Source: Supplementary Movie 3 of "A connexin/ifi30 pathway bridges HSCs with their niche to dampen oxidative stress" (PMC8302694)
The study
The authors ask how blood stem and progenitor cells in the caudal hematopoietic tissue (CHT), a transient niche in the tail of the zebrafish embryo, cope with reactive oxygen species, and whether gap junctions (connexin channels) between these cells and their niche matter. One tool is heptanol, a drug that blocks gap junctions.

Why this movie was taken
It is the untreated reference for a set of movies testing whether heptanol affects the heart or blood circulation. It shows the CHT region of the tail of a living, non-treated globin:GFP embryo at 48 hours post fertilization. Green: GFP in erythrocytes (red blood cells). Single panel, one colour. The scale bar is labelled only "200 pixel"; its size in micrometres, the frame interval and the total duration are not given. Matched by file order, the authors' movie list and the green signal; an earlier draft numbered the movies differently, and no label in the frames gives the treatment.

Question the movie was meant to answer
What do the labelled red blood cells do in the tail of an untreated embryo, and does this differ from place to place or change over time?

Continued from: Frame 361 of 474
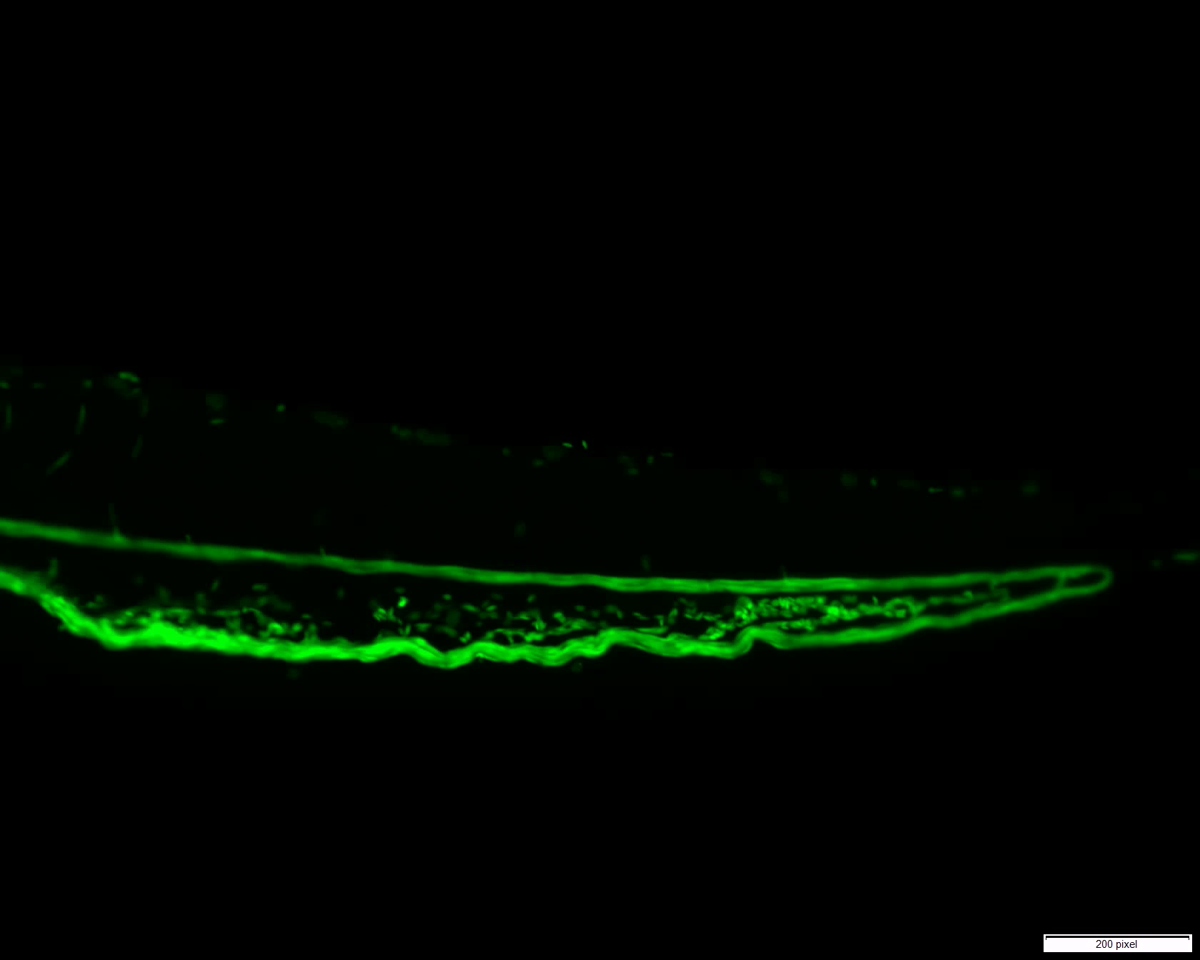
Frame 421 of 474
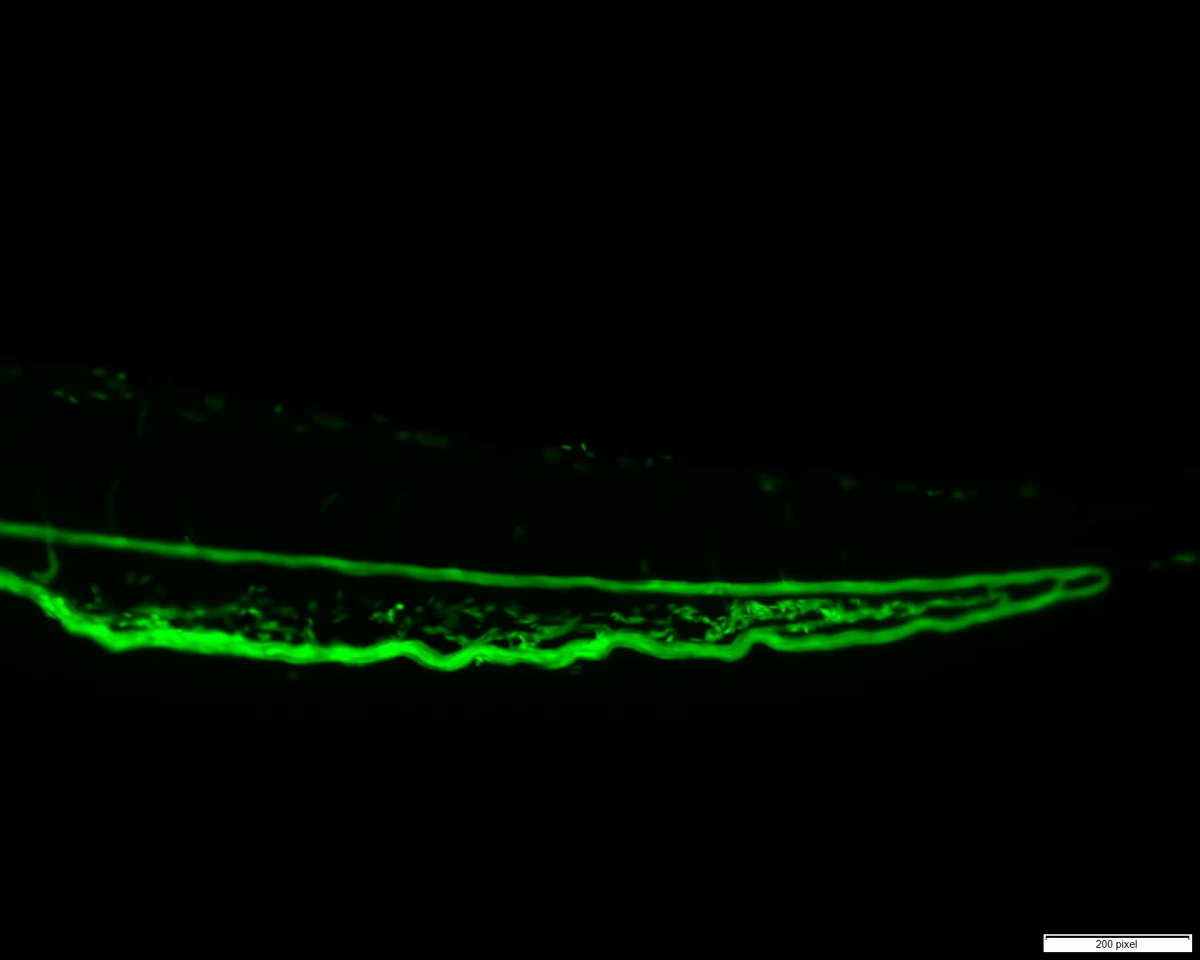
The main tail circuit stays fully perfused, but red-cell traffic through the tailward intersegmental vessels has thinned. No erythrocyte crosses the two branches nearest the tail tip in this interval, though both carried cells at intervals before, and in one a faint cell enters from the artery and stops near the base. The two branches nearest the trunk stay as busy as ever, so this is local; the feeding artery is still full, and narrowing, that lodged cell or chance in such sparse traffic could explain it.

The current frame falls in a fast phase across several vessels: the artery and vein are smooth, many plexus erythrocytes are drawn into threads, and the trunkward draining branch carries a continuous hooked streak into the vein. A shared pulse explains this.

The round cell in mid-CHT keeps its place while its neighbours regroup, so local arrest persists beside open flow. In the mid-tail branch, a cell pushes in below the stationary one, then retreats to the artery and is gone, again as expected for a dead end. A third cell has just appeared beside the bright pair along the back; it was absent one image earlier, so it is probably passing.

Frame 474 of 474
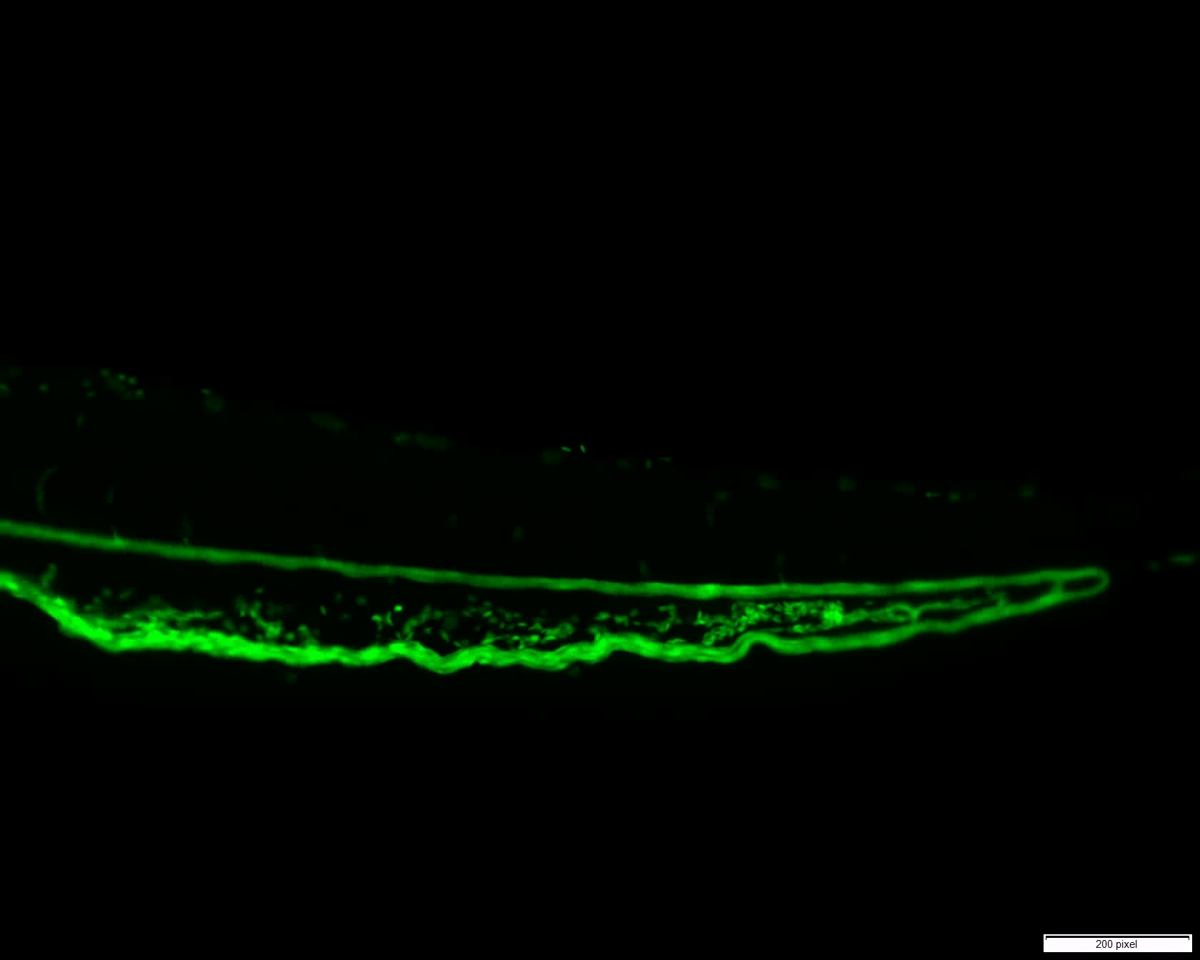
The main circuit ends the movie as it began, fully perfused and pulsing. The last frame falls in a slower phase: plexus erythrocytes, drawn into threads before, are short ovals again, the vein is coarsely streaked, the artery has become more uneven than a few frames earlier, and the trunkward draining branch holds only short spots. The vessels therefore change broadly together, as a shared heartbeat would require.

In the tailward pocket, a compact bright clump loosens and is present again at the end, so crowding there is probably transient packing in a slow channel. The round cell still holds its place in mid-CHT, as does the pair along the back; the third cell beside that pair slipped past within a few images and was never held.

The tailward intersegmental vessels remain sparsely used. The two nearest the tail tip still show no crossing cells, and the faint cell near the base of one stays put.

Untreated, then, fast columns in the artery and vein coexist with slow, regrouping plexus flow and a few local stalls. The main channels lose no perfusion, but some thin side branches lose their red-cell traffic.

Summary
The heart drives erythrocytes, the only labelled cells, tailward in the caudal artery; they turn near the tail tip and return trunkward in the caudal vein, with the CHT's sinusoids between. This circuit stays filled from frame 1 to frame 474, and cells move through it in regular pulses, nearly 60 in all. The pulse reaches the artery, vein, plexus and side branches almost together, with the venous side slightly behind, so plexus cells alternate between threads (frames 241 and 421) and short ovals (frames 301 and 474).

Cells advance about twice as far between images in the artery as in the vein, roughly eight times as far as in the middle plexus and about twenty times as far as in the crowded tailward pocket. In that pocket they still move, creeping trunkward.

Some intersegmental vessels carry cells up from the artery and others drain them from the back. One mid-tail branch behaves as a dead end: a cell slid back toward the artery by frame 351, and another entered and retreated before frame 421. The frame interval is unknown, so absolute speed, heart rate and elapsed time are too.

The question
The movie answers well for place. Erythrocytes stream through the artery and vein, regroup slowly in the plexus and enter the side branches intermittently, with a few local stalls.

Over time, filling and relative speeds of the main channels do not change, but two things drift. The pulse interval shortens from nearly 9 frames to under 8, if frames are evenly timed. Traffic through most mid-tail and tailward intersegmental vessels thins, and none crosses the two nearest the tail tip after about frame 350, while the two nearest the trunk stay busy. The cause is not shown. Sparse traffic leaves room for chance, although the decline spans many branches. As one untreated embryo, this sets a baseline but cannot show what heptanol does; small changes in pulse rate or side-branch traffic in a treated embryo would need this drift allowed for.

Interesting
First, the tailward pocket has its own route. A second, thinner link leaves the artery trunkward of the tip link and leads to a channel in which cells move trunkward into the pocket; others leave toward the vein. Slow transit in the pocket might favour stem cell lodging. I am confident of the slow transit, but the link to lodging is a guess. Imaging endothelial and stem cell reporters while tracking erythrocytes at high speed would test it.

Second, a short link joins the arterial and venous limbs just before the tail tip throughout. It may be a shunt that keeps flow going if the loop narrows. The link is clear, its function speculative. Particle tracking, then laser occlusion of the loop, would show whether it takes the flow.

Third, a bright cell drifts trunkward through mid-CHT, slows at about frame 181, settles by about 185 and stays to the end while its neighbours move. It is probably an erythrocyte caught by the wall or a narrowing; its arrival with the flow argues against a resident macrophage. The arrest is clear, its cause unknown. Endothelial and macrophage reporters would distinguish these.

